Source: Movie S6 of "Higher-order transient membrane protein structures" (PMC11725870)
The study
The authors ask how membrane signalling proteins, including the muscarinic M2 receptor (M2R, a G protein-coupled receptor), are arranged in the plasma membrane. They use immunogold electron microscopy, cryogenic light microscopy, reconstituted membranes and theory.

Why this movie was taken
Most of their images are of fixed or frozen membranes, so this one follows labelled receptors over time. PtK2 cells (a rat-kangaroo kidney line) express HA-tagged M2R. Receptors were labelled with a fluorescent antibody, then sparsely with a secondary antibody carrying a single 40 nm gold particle. Gold was filmed by differential interference contrast (grey) at 6.6 frames/s for 10 min; playback is four times faster. Green is M2R fluorescence from the same membrane region, laid over the gold movie. Fluorescence was imaged before and after the recording, not during it, so green is not a live signal. Single panel; no clock or scale bar is visible in the frames supplied, and pixel size is not given.

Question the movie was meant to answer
How do individual gold-labelled receptors behave over time, relative to where M2R fluorescence is located?

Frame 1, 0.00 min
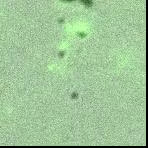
M2R is a seven-helix receptor in the plasma membrane that binds acetylcholine and activates Gi/o proteins. Because receptor and G protein must meet within the membrane, how receptors are spread out and how freely they diffuse can affect signalling. A GPCR diffusing freely in a cell membrane would typically cross a micrometre or so within seconds. Trapping in a receptor-rich domain, cytoskeletal barriers or clathrin-coated pits would hold it back. Each gold particle reports roughly one tagged receptor, or a few if the antibodies crosslink them, while most receptors carry no gold. The film asks whether tagged receptors wander, stay put, or exchange between receptor-rich and receptor-poor membrane.

At the start, M2R is unevenly distributed: one large dense patch and a string of smaller ones stand out from a weaker, more even signal. Of four well-separated gold particles, one sits at the edge of the densest patch, one just beside it, and one close to a smaller patch. The fourth lies in membrane with little M2R enrichment. Larger dark bodies at the field's edge may be gold clusters or cell structures. A single frame cannot show mobility, and the M2R map was not recorded simultaneously, so patches may have shifted since.

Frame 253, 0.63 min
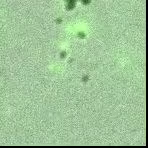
Receptor mobility differs between neighbouring sites. The gold-tagged receptor in M2R-poor membrane travels about three particle-image widths, mostly in one direction with small backward or sideways steps. The particle at the densest patch's edge barely moves, and the one beside the smaller patch only jitters around its starting point. This fits receptors being held at or near dense membrane, perhaps by the domain itself, a coated pit or the cortex. However, the particle on the far side of the dense patch, outside its brightest part, also shifts only slightly, so patch proximity is not the only possible explanation.

If a gold image is roughly diffraction-limited, the traveller covers under a micrometre in 38 s, slow for a free GPCR; antibody crosslinking could add drag. One track cannot separate slow diffusion from cortical flow or transport after internalisation. Whole-cell drift is unlikely, because its neighbours do not follow.

A fainter spot, perhaps defocused gold or a vesicle, moves more than one width through the weakly labelled membrane beside the string, so a second label may be mobile there. One large dark body extends into the field independently of the gold, leaving its identity open.

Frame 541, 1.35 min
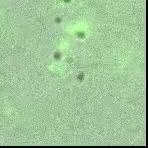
The gold-tagged receptor in M2R-poor membrane now wanders rather than travels. It goes out by more than one particle-image width, returns, then makes smaller sideways and backward steps, ending less than one width from its start. These reversals favour lateral diffusion, perhaps loosely confined by the cortex, and weaken my earlier suggestions of cortical flow or directed transport.

The receptor at the densest patch's edge stays within a fraction of a width, so it is probably held, although a coated pit or a crosslinked label could hold it just as well as an M2R domain. The receptor beyond that patch jitters by about half a width and returns. The one near the smaller patch slips almost one width away and now lies between two small patches, so its restraint is weak or temporary. Mobility is therefore graded rather than simply free or trapped.

The fainter spot moves about half a width away from the string, then back past its start toward it. The large dark bodies largely withdraw from the field while the held gold does not follow, arguing against whole-cell drift.

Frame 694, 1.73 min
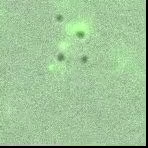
The gold-tagged receptor in M2R-poor membrane leaves the area it had been exploring, so the loose confinement I suggested earlier was at most temporary. It first steps toward the dense patch, swings sideways by more than one particle-image width, partly comes back, then steps toward the patch again, ending more than two widths from where it began. This changing course still looks like lateral diffusion, probably slowed by temporary obstacles such as cortical fences. One approach does not show attraction, and the receptor remains well outside the dense membrane.

The receptor at the patch's edge does not measurably move, so its restraint has now lasted over 1.7 min. The one among the smaller patches is nearly still, then shifts by about half a width at the end, again suggesting weak or intermittent holding. The receptor beyond the dense patch makes small excursions. Slow motion therefore occurs both at and outside dense M2R membrane, while the longest excursions remain in sparse membrane.

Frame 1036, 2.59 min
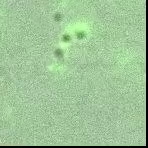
The roaming gold-tagged receptor has left sparse membrane and reached the M2R-rich region, showing that this region is accessible from outside. It covers about two particle-image widths in the first 9 s, then comes so close to the receptor held at the dense patch's edge that their images overlap. It backs away, so there is no lasting binding between the two. By 2.31 min it has moved to the junction between the dense patch and its smaller neighbour; it touches the held receptor's image once more near 2.42 min, then stays within about half a width. Probably it is being captured by whatever holds receptors here, such as a domain, a pit or the cortex, but a slow spell in a random walk could look the same.

The held receptor stays put, assuming the two did not swap places during the overlap. The one among the smaller patches slides over half a width toward the nearer patch. The faint label seems to pass close beside it and, by 2.4 min, lies between it and the farthest patch, so a second mobile label is also entering the string. The receptor beyond the dense patch only jitters. Because the M2R map is not live, entry is judged against patch positions that may have shifted.

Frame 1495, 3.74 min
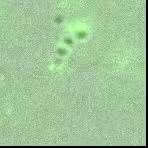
The receptor that roamed in from sparse membrane now looks retained. For 69 s it stays within about half a particle-image width at the junction between the dense M2R patch and its smaller neighbour, and its typical movement falls to about 0.15 widths per second, from about 0.4 in sparse membrane. This strengthens capture over a brief slow spell in a random walk. Because the same label moved widely before, gold drag alone cannot explain the slowing, though new crosslinking could. Retention is not rigid: the receptor edges toward the held one, then in the last 11 s slips about half a width back along the smaller patch.

The receptor at the dense patch's edge still barely moves. The one among the smaller patches shifts about half a width closer to the nearer patch early on, then mostly jitters there. The faint label edges along to the farthest patch's near border by 3.6 min, having started in weakly labelled membrane. Four labels thus line the M2R-rich string, consistent with domains, though coated pits or cortical corrals remain possible. The receptor outside it also stays local until a late, small shift, so slow motion is not unique to dense membrane.

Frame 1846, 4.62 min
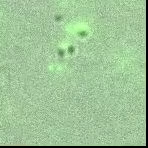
The receptor that roamed in from sparse membrane is retained but still mobile, moving around the smaller M2R patch instead of sitting at one point. It swings alongside its neighbour, partly returns, crosses to the patch's other side by about 4.2 min, then works back, ending beside the neighbour. These moves span about two particle-image widths, so my half-width estimate of its range was too small. If that width is a few hundred nanometres, the range exceeds a typical coated pit, making capture in a single pit less likely and a domain or cortical corral more likely.

The two gold images merge repeatedly, first near 3.8-3.9 min and several times between 4.13 and 4.48 min, but they separate each time, arguing against lasting crosslinking between them. Identities could have swapped during overlap.

The receptor at the dense patch's edge still barely moves, so holding differs even within the M2R-rich string. The receptor outside makes only small shifts. The faint label is last clear at the farthest patch's near border at 4.08 min and cannot be resolved afterwards, perhaps through defocus, detachment or internalisation.

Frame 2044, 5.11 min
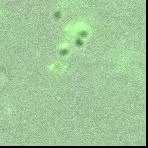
The receptor that roamed in from sparse membrane shows that retention at the smaller M2R patch is reversible. It first moves out and back by about half a particle-image width, briefly overlapping its neighbour. Between 4.78 and 4.95 min it crosses more than one width to the receptor held at the dense patch's edge, so their images touch. It then backs off by over half a width and moves sideways again, ending just outside the dense patch, about one width from the held receptor.

The reversals fit diffusion among neighbouring receptor-rich sites. Its range now spans two patches, so capture by one small domain no longer fits. Hopping between domains, or a larger cortical corral around the string, is more likely.

The held receptor stays put and the one at the smaller patch creeps slightly. The receptor outside shifts by nearly half a width at the end. A faint spot appears in the farthest small patch by 5.03 min; if it is the one lost earlier, defocus is likelier than detachment or internalisation.

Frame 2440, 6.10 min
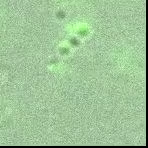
The roaming gold-tagged receptor remains confined to the M2R-rich string, now moving in the gap between the dense patch and its smaller neighbour. It briefly touches the held receptor's image at about 5.15 min, slips back, pauses, approaches again by 5.63 min, swings away by about one particle-image width by 5.94 min, then mostly returns. It has now stayed along the string for about 3.5 min, despite having crossed sparse membrane freely before. Because it lingers beside the patches rather than on them, a cortical corral around the string looks somewhat more likely than tight trapping within a domain, though the patches may have moved since they were mapped.

The receptor at the dense patch's edge stays held until a fraction-of-a-width shift inward at the end. All the gold loses contrast then, so slight defocus could explain that shift. The one at the smaller patch jitters. The receptor outside steps nearly one width farther from the dense patch at about 5.65 min and does not come back, so it was only temporarily restrained. The faint label lies inside the farthest patch until about 5.6 min, then moves to its near edge by 5.77 min, showing that it too is mobile within M2R-rich membrane.

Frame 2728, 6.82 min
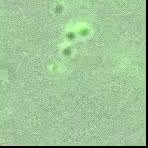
The roaming gold-tagged receptor still shuttles along the M2R-rich string, now crossing the patches as well as the gap. Within about 7 s it moves more than one particle-image width onto the smaller patch. It then merges with its neighbour at 6.34 min, separates by 6.46 min, hovers in the gap and reaches the dense patch's near edge by 6.82 min. This weakens my earlier argument that it lingers beside the patches: hopping between domains and a corral enclosing them now fit about equally well. Its identity is probable rather than certain, because the two particles could have swapped.

The fainter spot slips from the farthest patch's near edge into that patch by 6.46 min and remains there, supporting a mobile fifth label that also explores M2R-rich membrane. The held receptor barely moves, and the neighbour shifts only slightly. The receptor outside jitters back and forth while working about half a width farther from the dense patch, so its restraint is loose.

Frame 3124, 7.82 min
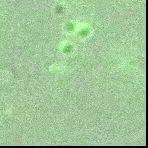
The roaming gold-tagged receptor now explores the dense M2R patch itself, showing that this membrane is accessible and still lets a receptor move. It first hovers at the near edge, then between 7.15 and 7.32 min moves over one particle-image width into the patch. There it approaches the held receptor, their images run together from about 7.42 to 7.72 min, and it then separates to the patch's opposite end. The held receptor meanwhile stays put in the same patch, so dense membrane alone probably does not explain its restraint; a local anchor, coated pit or crosslinked label seems likelier. The overlap leaves a possible swap of identities.

About 30 s spent moving within one patch without leaving suggests a fluid, receptor-retaining domain, though a cortical corral remains possible.

The receptor at the smaller patch shifts up to half a width into it, then partly back. The faint fifth label crosses to the farthest patch's outer edge by 7.15 min and stays there, dimmer but present, so it has not detached or been internalised. The receptor outside makes only small moves.

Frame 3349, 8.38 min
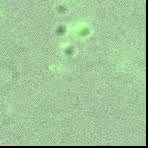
The roaming gold-tagged receptor leaves the dense M2R patch, so any hold there is reversible and the patch boundary is permeable both ways. It first edges toward the held receptor until their images partly merge at 7.91 min. Within 6 s it moves about one particle-image width out to the patch's edge, and by 8.10 min it lies clear of the patch. It then brushes the smaller patch's flank, turns back and ends in M2R-poor membrane beside the dense patch. Outside, it typically moves about half a width per second, roughly twice as far as it did inside the patch, so the dense membrane probably does slow it, although one receptor's short visits are thin evidence.

Its first residence in the patch was fairly short, so retention is leaky. Because it still stays within about a width of the string, a leaky corral extending beyond the patches, or brief repeated capture by them, would fit; 20-odd seconds outside cannot decide, and the mapped edges may have moved.

The held receptor stays put, again favouring a local anchor unless identities swapped. The receptors at the smaller patch and outside shift only slightly, and the fifth label stays at the farthest patch's outer edge.

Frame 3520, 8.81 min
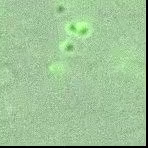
The roaming gold-tagged receptor returns to the dense M2R patch, so its exit was a short excursion rather than an escape. From M2R-poor membrane it edges toward the patch, reaches its border by 8.52 min and lies inside by 8.59 min, having moved more than one particle-image width. It draws close to the held receptor by 8.66 min and backs off again, without lasting pairing, then makes only small moves.

Reversible partitioning into a receptor-rich domain would give this exit, return and pause, but so would diffusion within a leaky corral surrounding the string. The repeated returns suggest that the mapped patch still marks a real membrane site, and that whatever retains receptors there outlasts individual visits. Its steps shrink again once it is inside, which repeats the slowing of its first visit and favours a difference in the membrane itself over a surrounding fence alone.

The held receptor stays put, consistent with a local anchor. The receptor at the smaller patch shifts about half a width toward the dense patch, and the one outside barely moves. The fifth label remains at the farthest patch's outer edge.

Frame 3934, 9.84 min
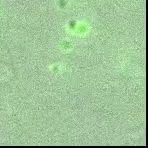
The roaming gold-tagged receptor remains associated with the dense M2R patch but is not fixed within it. It slides inward until its image joins the held receptor's at 9.15 min, then moves out by about a particle-image width to the patch's outer border, where it makes only small shifts after 9.50 min. Again, contact brings no lasting pairing.

The held receptor creeps inward by about a third of a width, so its anchor has some give. The one at the smaller patch moves about half a width into it. Both look fainter there, as focus drifts and the bright M2R overlay masks the gold.

The fifth label moves back from the farthest patch's outer edge into its interior by about 9.4 min and sharpens, so its earlier dimness was probably defocus or overlay. The outside receptor shifts over half a width away from the dense patch, mostly by 9.32 min, and this takes it into a separate, weaker M2R-enriched spot at the field's margin. All the tracked labels now lie on or at M2R-enriched membrane, favouring long-lived, leaky receptor-retaining sites. A cortical corral is not excluded, and neither is a slow flow carrying several labels the same way.

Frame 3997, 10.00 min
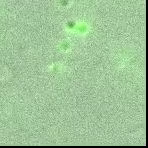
The gold-tagged receptors stay local over the last 10 s, and none changes membrane region. The roaming receptor shifts by only a fraction of a particle-image width at the dense M2R patch's outer border, extending its pause there to about 30 s. Earlier pauses ended in renewed movement, so this need not be permanent capture. The held receptor, the one at the smaller patch and the fifth label stay within their patches, though saturated overlay makes their gold contrast uncertain. The outside receptor only jitters in the weaker spot at the field's margin.

Across the film, one receptor crossed sparse membrane, reached the M2R-rich string and then repeatedly left and re-entered individual patches without leaving the area for over 7 min, taking smaller steps in rich than in poor membrane. A fainter label also moved from weakly labelled membrane to the string's far end and stayed. That best fits long-lived, leaky sites that retain receptors while allowing movement within and between them. With few tracks, a non-live M2R map, possible identity swaps and some slow motion in sparse membrane, a receptor-rich domain cannot be separated from a cortical corral.

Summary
M2R diffuses laterally in the plasma membrane, and its spread affects how often it meets G proteins. Here M2R was concentrated in a string of patches, and gold-tagged receptors differed greatly in mobility. One wandered through M2R-poor membrane until about 1.8 min and reached the string by about 2 min. It stayed in that neighbourhood for over 7 min, shuttling between patches (3.7-6.8 min), exploring the dense patch (7.2-7.9 min), leaving briefly (about 8.0-8.5 min) and returning. A second, at the dense patch's edge, barely moved between notes but crept inward by nearly one particle-image width overall. A third, beside the smaller patch, ended inside it. A faint fifth label began in weakly labelled membrane, reached the farthest patch's border by about 3.6 min and stayed in or at that patch, apart from a gap near 4.2-5.0 min when it was not resolved. The fourth receptor, outside, moved in small steps that added up to more than two widths and ended in a weaker M2R-enriched spot at the field's margin. Leaky receptor-retaining domains fit best, but a cortical corral, local anchors and label crosslinking remain possible.

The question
Partly. Individual receptors behaved differently: one, and probably a fainter second label, moved from weakly labelled to M2R-rich membrane and remained there while still mobile, and others stayed at or in patches. The 2.59 min frame shows the main arrival, 5.11 min movement between patches, 8.38 min the excursion outside, and 10.00 min all five labels on or at M2R-enriched signal. Retention near M2R-rich membrane is therefore supported, and it is reversible for individual patches. The roaming receptor typically moved about 0.4 of a particle-image width per second in M2R-poor membrane and about 0.2 in rich membrane, with the same contrast when it left the dense patch and returned. That is suggestive of slower diffusion in patches, but from one receptor. Few tracks, possible identity swaps and a non-live M2R map prevent measuring partitioning or separating domains from corrals.

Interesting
First, labels ended where M2R was enriched: the held and smaller-patch receptors moved inward, and the outside receptor and the fifth label each reached a patch. Receptors may settle where patch affinity is strongest. Confidence is low: three of these moved in a similar direction late in the film, so slow cortical flow or drift against the fixed map could contribute, although the fifth label did not follow. Live M2R imaging with fixed fiducial beads would test this.

Second, one receptor roamed the dense patch, in smaller steps than outside, while another stayed nearly fixed. Patches may be viscous or weakly adhesive yet contain anchors or coated pits. In PtK2 cells, gold-tagged lipids are confined by compartments of only about 0.1 micrometre for milliseconds (PMC12597221), so minutes of retention along the string would need an unusually large and durable corral, or something besides fences. Confidence in the difference is moderate, in its cause low. Monovalent labels, a clathrin marker and actin disruption would separate the explanations.

Third, the roaming receptor repeatedly met its neighbours without lasting pairing. Retention may thus rely on many weak interactions or the membrane environment instead of stable dimers. This would extend earlier tracking in cardiac cells, which found M2R evenly spread, freely diffusing and only reversibly dimeric (PMC3605596). Confidence is low, because image overlap is not molecular contact. Two-colour single-molecule tracking with Fab labels, with and without agonist, would test it.

